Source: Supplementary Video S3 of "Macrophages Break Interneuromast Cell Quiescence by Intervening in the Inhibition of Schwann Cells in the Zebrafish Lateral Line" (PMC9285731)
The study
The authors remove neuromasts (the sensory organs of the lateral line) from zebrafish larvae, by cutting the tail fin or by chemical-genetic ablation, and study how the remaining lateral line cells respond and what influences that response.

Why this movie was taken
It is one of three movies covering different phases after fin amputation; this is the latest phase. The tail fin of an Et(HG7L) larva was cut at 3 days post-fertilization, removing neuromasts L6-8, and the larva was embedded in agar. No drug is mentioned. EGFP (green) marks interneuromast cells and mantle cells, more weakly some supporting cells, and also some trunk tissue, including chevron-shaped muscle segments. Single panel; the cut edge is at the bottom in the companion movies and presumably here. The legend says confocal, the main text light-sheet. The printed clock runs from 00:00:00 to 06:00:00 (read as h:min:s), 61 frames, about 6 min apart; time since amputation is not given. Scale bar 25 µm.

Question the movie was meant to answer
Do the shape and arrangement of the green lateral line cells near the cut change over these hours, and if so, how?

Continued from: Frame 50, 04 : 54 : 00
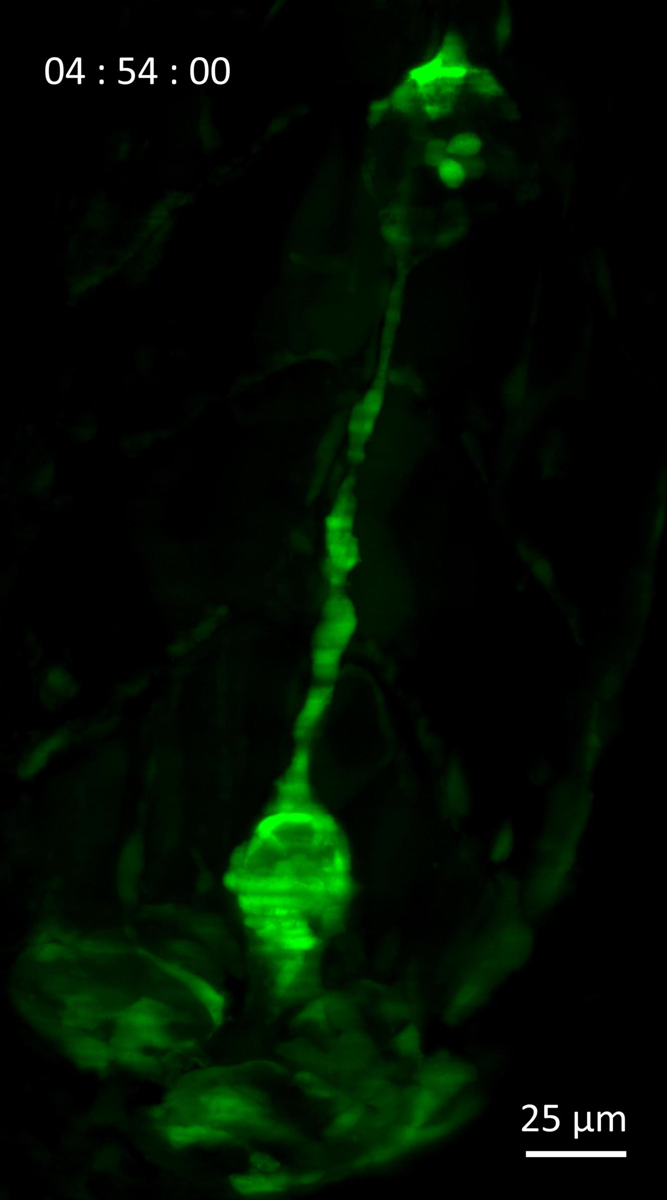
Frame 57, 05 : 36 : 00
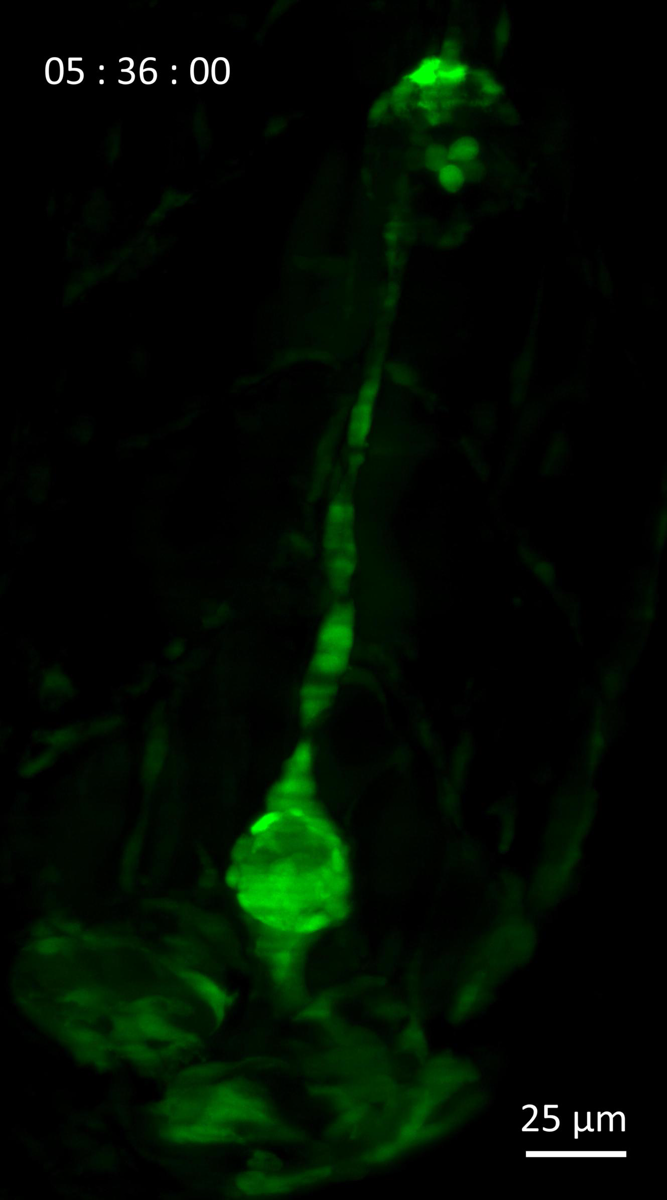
The terminal cluster is rounding into a compact, organ-like ball. Its wound-facing end drew up, shortening the mass by about 4 µm to roughly 30 µm across. From about 05:06 a sharp constriction set this ball off from its former tapered tip, leaving a fainter stalk toward the cut, so some cells probably stayed outside as the rest pulled in. A bright, curved rim lined the ball's wound-facing end by about 05:12, and the dark flank pocket deepened to a notch and then closed between 05:24 and 05:36. A rim at the formerly open side strengthens the comparison with mantle-like cells enclosing weaker-expressing ones. The headward cap has become thinner and patchy over an irregular dim area, however, and no apical centre is resolved. Cells probably rounded the mass by tightening their contacts.

The cord has split again, at a different place. The gap-filling body joined the pair's lower cell into a unit about 30 µm long, then a pinch below it sharpened from 05:12. A broad cone has re-formed between this pinch and the cluster, so my suggestion that the earlier cone's cells had joined the cluster now looks weak. The upper waist persists, and the cell above it lost about half its brightness between 05:18 and 05:36 while the chain farther headward did not, probably by shifting in depth. No division is evident.

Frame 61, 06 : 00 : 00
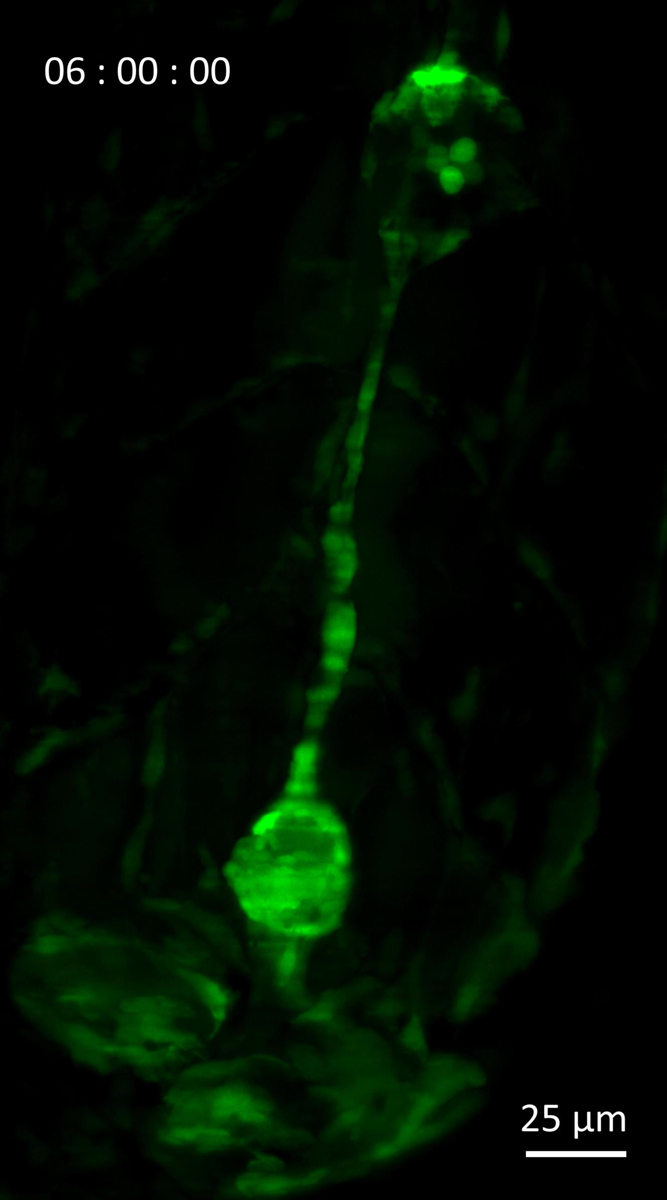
The terminal cluster is holding its organ-like form and its size, but its cells are still adjusting. The mass remains about 30 µm long and wide from cap to rim. Its two ends have become blunter, and one flank pushed out a blunt point, so the outline is less smoothly round than before. The wound-facing rim became patchy from 05:48, weakening my enclosure reading. The headward arc instead became more continuous over a dim area that persists at about half the brightness of the cap, which still fits mantle-like cells bordering weaker-expressing ones. The faint stalk toward the cut remains, now almost detached from the ball.

The cone narrowed into a slim stalk. Its cells may be merging with the cluster or stretching along the line. The pinch above it softened, while the cord's waist persists and the cell above it partly regained brightness, so the chain remains beaded yet connected.

Over six hours, the cells compacted a tapered mass about 65 µm long into a rounded cluster, and the cord repeatedly broke and rejoined. This resembles neuromast assembly, but a rosette centre, hair cells and division remain undemonstrated.

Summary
Interneuromast cells connect the lateral line's sensory organs and, in other work, act as progenitors that can build new neuromasts when released from Schwann-cell inhibition (PMC4823859, PMC3957165). Here the EGFP-marked cells had already gathered beside the presumed cut at 00:00, in a tapered mass about 65 × 40 µm. They compacted fastest at first: between 00:12 and 00:36 the wound-facing tip drew back about 9 µm, and around 00:48 a process at the neck probed briefly. From about 00:30 onward the cluster kept a dim core, about half as bright as the cells on its headward side, consistent with weakly expressing supporting-type cells beside mantle-like ones; its headward border became a steady arc from about 01:42. A cleft near the wound lasted from about 01:12 to about 04:00, and a pocket in nearly the same place closed by 05:36, so contacts or cell depths were still shifting. Meanwhile the cord pinched near 02:54, formed a waist from 03:36, partly rejoined by 04:54 and pinched again from 05:12. From about 05:06 a constriction separated the cluster from a faint stalk toward the cut. By 06:00 the mass was a rounded cluster about 30 µm across, still linked to the surviving chain. Tightening adhesion and cortical tension probably drove the rounding. Division and clear entry of cord cells into the cluster were not seen.

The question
Yes. The cells near the cut change from a tapered mass into a compact, rounded cluster with a distinct neck, while the cord above becomes beaded. The movie answers the shape question clearly: compare 00:00, 00:48, 02:30 and 06:00. In the companion movie of an earlier phase, from another recording, the terminal mass stays elongated over six hours and keeps putting out processes at its wound-facing end, so rounding is a feature of this later phase. The arrangement question is answered only partly. A dim core with a bright headward border, seen at 02:30, 04:06 and 06:00, resembles the surviving neuromast, but the wound-facing rim was patchy at the end. The change fits assembly of a new neuromast. However, cell boundaries, apices, nuclei and hair cells are not resolved, and this single untreated larva cannot show what controls the response.

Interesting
The cluster's projected area fell by roughly half, and its summed EGFP signal by about a third, while the stump tissue did not fade. Bleaching is therefore an unlikely cause. Cells may have become taller and packed in depth, as in an epithelial rosette, or lowered their EGFP, as the central cells of a regenerating neuromast do with a similar reporter (PMC4823859); departure, death or leaving focus could contribute, and small blebs or fragments appeared briefly at several sites. The shrinkage is clear, its cause uncertain. Volumetric imaging with membrane and nuclear markers would give cell number, height and volume.

The cord repeatedly pinched and rejoined at changing sites, without early loss of signal to the cluster. Its cells may remodel contacts under tension between the cluster and the chain. I am confident of the outline changes, but not of the tension. Laser cutting with recoil measurement, a cadherin reporter and single-cell tracking would test this.

The cluster's bright border was most persistent headward, as was the surviving neuromast's bright cap. Mantle-like identity might arise first where the cord joins, or optical depth might favour that side. Confidence is low, especially because the surviving neuromast's opposite rim appeared late. Mantle and supporting-cell markers, followed in three dimensions until hair cells form, would distinguish these.

